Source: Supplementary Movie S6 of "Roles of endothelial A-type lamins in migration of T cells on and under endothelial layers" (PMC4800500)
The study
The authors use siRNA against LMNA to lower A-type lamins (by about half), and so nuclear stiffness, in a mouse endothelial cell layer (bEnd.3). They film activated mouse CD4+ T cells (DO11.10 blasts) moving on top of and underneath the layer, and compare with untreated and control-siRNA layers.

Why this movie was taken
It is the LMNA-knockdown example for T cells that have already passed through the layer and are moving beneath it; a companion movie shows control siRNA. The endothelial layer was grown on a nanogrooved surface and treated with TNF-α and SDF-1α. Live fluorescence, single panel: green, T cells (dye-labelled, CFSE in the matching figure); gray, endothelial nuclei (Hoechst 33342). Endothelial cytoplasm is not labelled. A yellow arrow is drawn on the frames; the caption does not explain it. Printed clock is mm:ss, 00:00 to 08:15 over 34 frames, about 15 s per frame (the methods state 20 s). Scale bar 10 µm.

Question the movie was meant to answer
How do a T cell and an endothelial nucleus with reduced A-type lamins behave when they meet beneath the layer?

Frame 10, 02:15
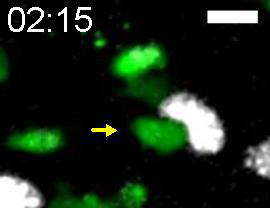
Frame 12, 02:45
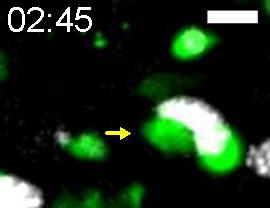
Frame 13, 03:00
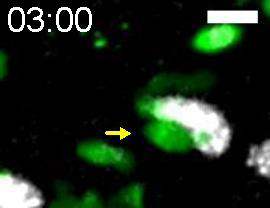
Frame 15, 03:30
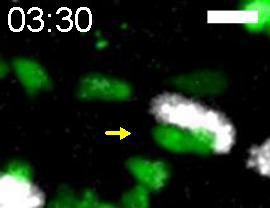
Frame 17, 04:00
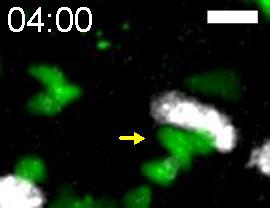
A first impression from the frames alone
A CFSE patch ringed by chromatin may be a T-cell protrusion pressing a pit into or beneath the nucleus. Seen: at 03:00 a small CFSE patch sits in a Hoechst-poor spot with Hoechst on its sides; it then joins the arrowed cell's body and the spot opens into the dent. Known: T cells make invadosome-like protrusions that probe endothelial cells. Inferred: a localised protrusion may have indented the underside before the whole front moved in. A small pit deforming the nucleus before gross indentation spreads there would be a distinct step. Another cell's overlap or a sloping nuclear edge could look similar.

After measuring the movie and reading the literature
T-cell front opens brief window in neighbouring nucleus
In one filmed contact, a T cell crawling beneath a blood-vessel cell pushed against that cell's already bent, lamin-reduced nucleus, and the DNA signal disappeared from a small spot that stayed ringed by DNA for one to two frames (15 to 30 seconds) and then opened into a deeper notch.

First, the limits. This is one event in one T cell and one nucleus. Depth, force, envelope shape and dependence on lamin loss cannot be tested here: live imaging was widefield, the display is saturated, and there is no envelope or actin label.

A T cell moving under lamin-reduced endothelium meets a nucleus and bends it into a hook. The first reader noticed a green spot inside the nucleus at 03:00, ringed by chromatin, and proposed a small protrusion pressing a pit before the whole front moves in.

The spot is real. Separating the dyes shows a hole in the Hoechst signal itself. In a fixed window Hoechst falls 253, 245, 141, 75, 62, 46 over frames 11-16 while T-cell dye rises 1, 8, 75, 128, 132, 134. Searching every frame for an enclosed Hoechst minimum filled with T-cell dye finds frames 13 and 14, plus one trivial four-pixel hit elsewhere. The strip closing the hole thins from 145 to 9 by frame 16, having begun to thin at frame 12.

The proposed order does not hold. The nucleus was already strongly bent: solidity fell from 0.967 to 0.888 by frame 11. Nor is the patch a separate probe: dye runs from the arrowed cell through the strip into the hole, as a tongue roughly 2.7 um wide. T-cell area is unchanged, so there is no sign of a second cell joining.

The best reading is that the T cell's broad front wedged into the hooked lobe and displaced chromatin, with a strip of nucleus left briefly across its neck. Overlap by another T cell at frames 22-23 did not lower Hoechst (153 to 161 over 228 px), against 248 to 148 for the pit; but at frame 24 that cell went with a partial fall, 178 to 151, and saturation biases the test. Hoechst loss also accompanied the ordinary edge dent at frame 9, so only the ring is distinctive. A curled lobe closed by blur remains possible. A known type of invasive protrusion is unlikely: those are apical and 0.2-1 um deep.

In the control movie the T cell makes only a shallow dent and no hole, but never overlaps the nuclear interior, so this absence says little about lamin.

The source paper reports pushing and deformation, and Fig. 8B prints apparently this frame without comment. Transient invaginations round posts are known. What remains is an undescribed intermediate, seen once. Unsaturated 3D imaging of nuclear envelope and T-cell membrane in many contacts would settle it.

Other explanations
1. Discrete invadosome-like protrusion pitting first (first reader): about 8%. For: local enclosed minimum; small CFSE dip at the rim. Against: about 2.7 um wide, continuous, becomes the front; gross dent came first; described probes are apical, about 0.2-1 um deep, about 20 s life. Test needed: actin label; not available.
2. Another T cell overlapping: about 5%. For: a bright cell covers the hook at f12 and is gone by f13; another cell touches the nucleus at f13; a crossing cell gives a partial Hoechst fall at f24. Against: area and continuity account for the patch; most crossing frames show no loss.
3. Fold, tilt or curl of the hooked lobe with the T cell beside it, rim closed by blur: about 20%, and it would make the ring only apparent. For: nucleus already hooked, upper-left lobe dims after f13, widefield. Against: the site was solid Hoechst at f10-11, so a gap still had to form there. Test needed: z-stack; not available.
4. Nucleolus or chromatin-poor spot: under 3%. None at f10-11, though saturation could hide a mild one; CFSE fills the spot.
5. Compression, bleaching, drift, splice: under 3%. Other nucleus 213-220 over f11-17; no repeated frames (differences 4.6-11.6); hole about 1.4 um over successive frames.

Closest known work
Nearest: PMC4800500 (source, opened): same movie, same deformation, and this very frame printed. What is left as new is only the undescribed ringed intermediate, n=1.
PMC9376816 (opened, passages): nuclei form transient deep local invaginations round 1 um posts, and Lmna-null nuclei entangle; same mechanics, but the obstacle is a post, not another cell.
PMC5810271 (opened, passages): same bEnd.3 subendothelial crawling; T cells deform endothelial cytoplasm from beneath, nuclei stiff obstacles; no nuclear pit.
PMC4657048 (opened, passages): apical invadosome-like protrusions; differs in side, size and target.
PMC8167051 (opened, passages): neutrophils deform around focal adhesions; few crawl under nuclei.

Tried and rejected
Basin depth alone: ordinary chromatin texture gives depths up to 33 levels with CFSE about 0, so not diagnostic; adding CFSE>30 leaves f13, f14 and one trivial hit at f23. Overlap test over all frames, then limited to pixels at least 7 px inside the nucleus: mostly no loss under other T cells, but partial loss at f24. Arrowed-cell overlaps at f7 (236 to 195) and f9 (249 to 100) are edge displacement of the first dent, not enclosed. S5 searched in every frame with the same detector: none; one stray small Hoechst minimum near an edge at f2 (value 2) goes with a CFSE maximum of 41 and a shallow dent or arrow masking, not a hole. Lower-left nucleus in the main movie: none. S2/S3 unusable.

